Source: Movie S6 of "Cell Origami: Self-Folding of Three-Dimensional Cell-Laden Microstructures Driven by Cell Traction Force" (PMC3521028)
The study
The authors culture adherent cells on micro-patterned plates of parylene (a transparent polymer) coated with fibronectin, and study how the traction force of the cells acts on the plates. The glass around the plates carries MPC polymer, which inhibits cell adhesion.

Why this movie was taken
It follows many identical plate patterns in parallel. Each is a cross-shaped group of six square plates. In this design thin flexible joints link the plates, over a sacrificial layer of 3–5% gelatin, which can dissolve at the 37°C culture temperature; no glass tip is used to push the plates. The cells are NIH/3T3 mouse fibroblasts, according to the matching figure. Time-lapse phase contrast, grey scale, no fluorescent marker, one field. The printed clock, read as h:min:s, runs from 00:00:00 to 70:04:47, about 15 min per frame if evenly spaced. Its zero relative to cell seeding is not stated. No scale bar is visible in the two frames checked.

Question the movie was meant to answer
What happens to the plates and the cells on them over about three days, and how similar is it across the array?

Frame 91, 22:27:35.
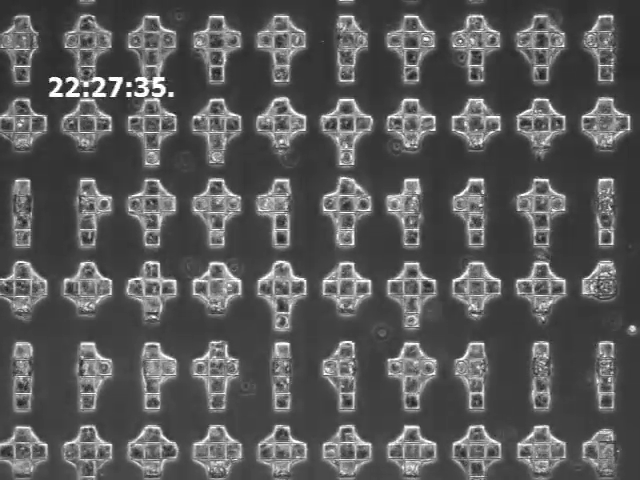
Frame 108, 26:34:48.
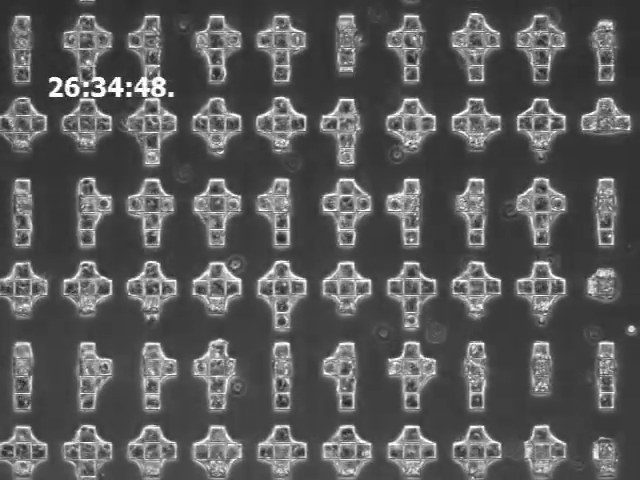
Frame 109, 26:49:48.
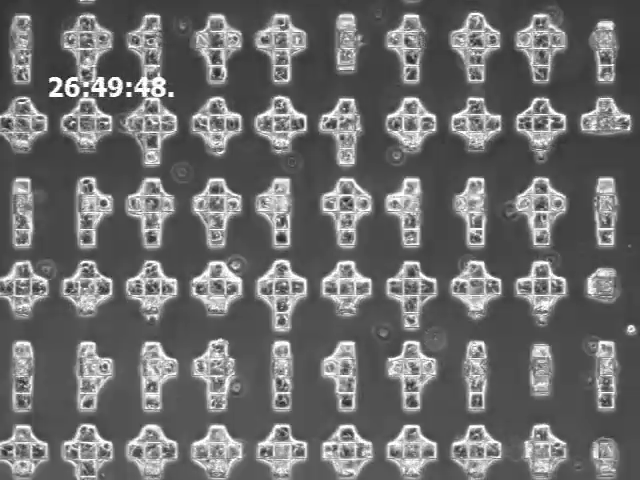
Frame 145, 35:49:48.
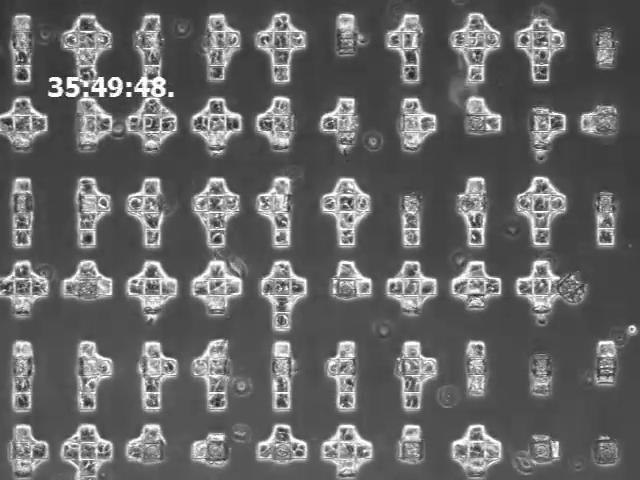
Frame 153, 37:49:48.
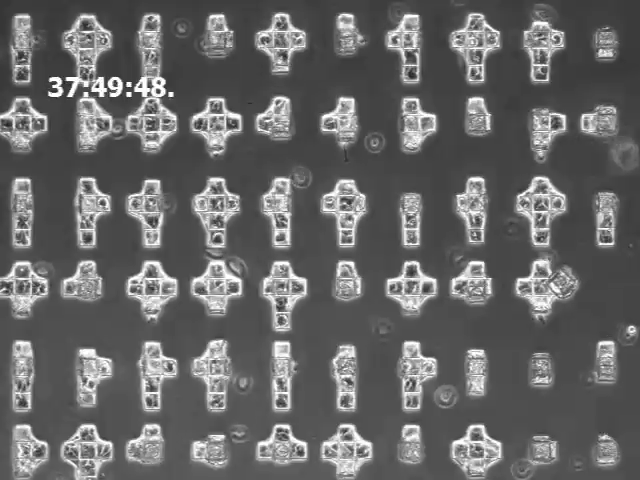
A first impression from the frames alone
The last flat plates lie at opposite ends of the net in the two ring layouts. Seen: in rows one, three and five, late nets mostly keep the lower long-arm plates flat, with the head swung down onto them. In rows two, four and six, late nets mostly keep the top plate, often with one side plate. Inference: the position of the first fold seems to set a folding direction through the whole net, so the plate that serves as the base is not fixed by the cross geometry. The ring design may bias the entire route and not only the first joint.

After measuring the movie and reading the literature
Marked plates fold first; the rest follows loosely
In six-plate nets folded by cells, a ring mark on the bottom plate goes with that plate folding early and the top plate tending to fold last, but when the marks are on the two side plates either end of the net may fold first.

The decisive test, nets with the ring moved or left out, is not available: layout is tied to row in one field, and the only ringless cube movie (S3) is one net pushed by a tip. What follows is association.

Fibroblasts pulling on a flat cross of six plates fold it toward a cube over three days. Ring marks sit on both side plates in odd rows and on the bottom plate in even rows. The first reader saw late odd nets keep the long arm flat and late even nets keep the top flat, and inferred that the first fold directs the whole route.

I registered the movie, fitted the plates, timed when each left its footprint and checked all 60 nets by eye. The even half largely holds. The bottom plate emptied before the top in 20 of 20 nets of rows 2 and 4; by onset of folding, in 17 of 18, net 4.5 being the exception. The top was last of the three other outer plates in 16 of 23 nets and was not in 7. The odd half holds only for stragglers: the top end left first in 17 nets and the bottom in 12, or 16 to 11 by onset, not distinguishable from even odds. Top and bottom survive similarly to about frame 211, then 3 top v 10 bottom plates remain among 28 nets.

So the strong interpretation is not supported. Marked plates leave first in 22 of 25 odd and 14 of 16 even nets, so much of the even-row result restates that the marked plate goes early. The unmarked top plate shifts only weakly between layouts (p=0.08; onset p=0.13), against over 120 frames for the bottom plate. Survivorship of a flat two-plate arm could explain the late odd nets, but its own test was not significant (8 of 17 v 2 of 12, p=0.13).

Evidence the other way: the top is last more often than chance in even rows, the unmarked lower-middle plate also empties earlier there (p=0.00015), and odd rows lean toward top-first. A modest carry-over remains possible.

The paper's text, in the passages read, mentions neither rings nor order; Figure 6A shows the same field without comment. Table S1 and S5 add nothing on this. Pathways that vary with the net are known in cell-free cubes. I rate this a real but mostly ordinary pattern.

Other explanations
1. The first fold sets a direction through the net (first reader). For: top last in 16/23 even nets; unmarked lower-middle plate earlier in even rows (p=0.00015); odd rows lean top-first (17:12). Against: that odd lean is not distinguishable from even odds (p=0.46; 0.44 by onset); top-plate timing differs weakly (p=0.08; 0.13 by onset). As a strong rule for the whole route about 5%; as a modest bias about 20%.
2. Row or position effect unrelated to rings. For: layout and row are fully confounded; odd nets further right start earlier (rho -0.49, p=0.006). Against: row types interleave, so a smooth gradient cannot alternate. About 5%.
3. Cross geometry alone. For: in ringless S3 (1 of 1 net) the head folded first and the long arm stayed flat longest. Against: a glass tip pushed the head and side plate; it cannot give bottom-first in 20/20 even nets (17/18 by onset). Under 2% as sole cause.
4. Image artefact. Clock text covers four plates, debris overlies net 1.9, drifting cubes rest on nets such as 4.6, 4.9 and 3.6 and give some false 'plate present' scores late. It does not alter the order counts materially; 3.9 is a near tie.

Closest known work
Nearest: PMC2636878 (opened by passages), self-assembly of all 11 cube nets, where nets fold by one of two pathways and sections can fold at different rates. Same: the net influences which sections fold when. Differs: self-assembling panels without cells, and no marked plates. Left as new: only the counts by mark layout in cell-folded nets. PMC3521028 (opened): the source; same field in Fig. 6A, no count. PMC5852161 (opened by passages): self-folding of co-cultured cells on microplates; no folding order found. PMC6710780 (opened by passages): model of the folding angle by an adherent cell; no net order found.

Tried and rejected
Thresholds 30-70 (order counts stable). A second measure, fold onset, to check footprint emptying: odd 16:11, even 1:17 (one exception, 4.5). Stalling by which end went first: 8/17 v 2/12, not significant. Top plate as unmarked control: p=0.08 and 0.13, inconclusive rather than a proof of no effect. Checked registration, duplicates, clock overlap, debris and drifting cubes. S3 as ringless control: tip-pushed, one net. Literature searches for folding order in cell-driven nets gave nothing closer.

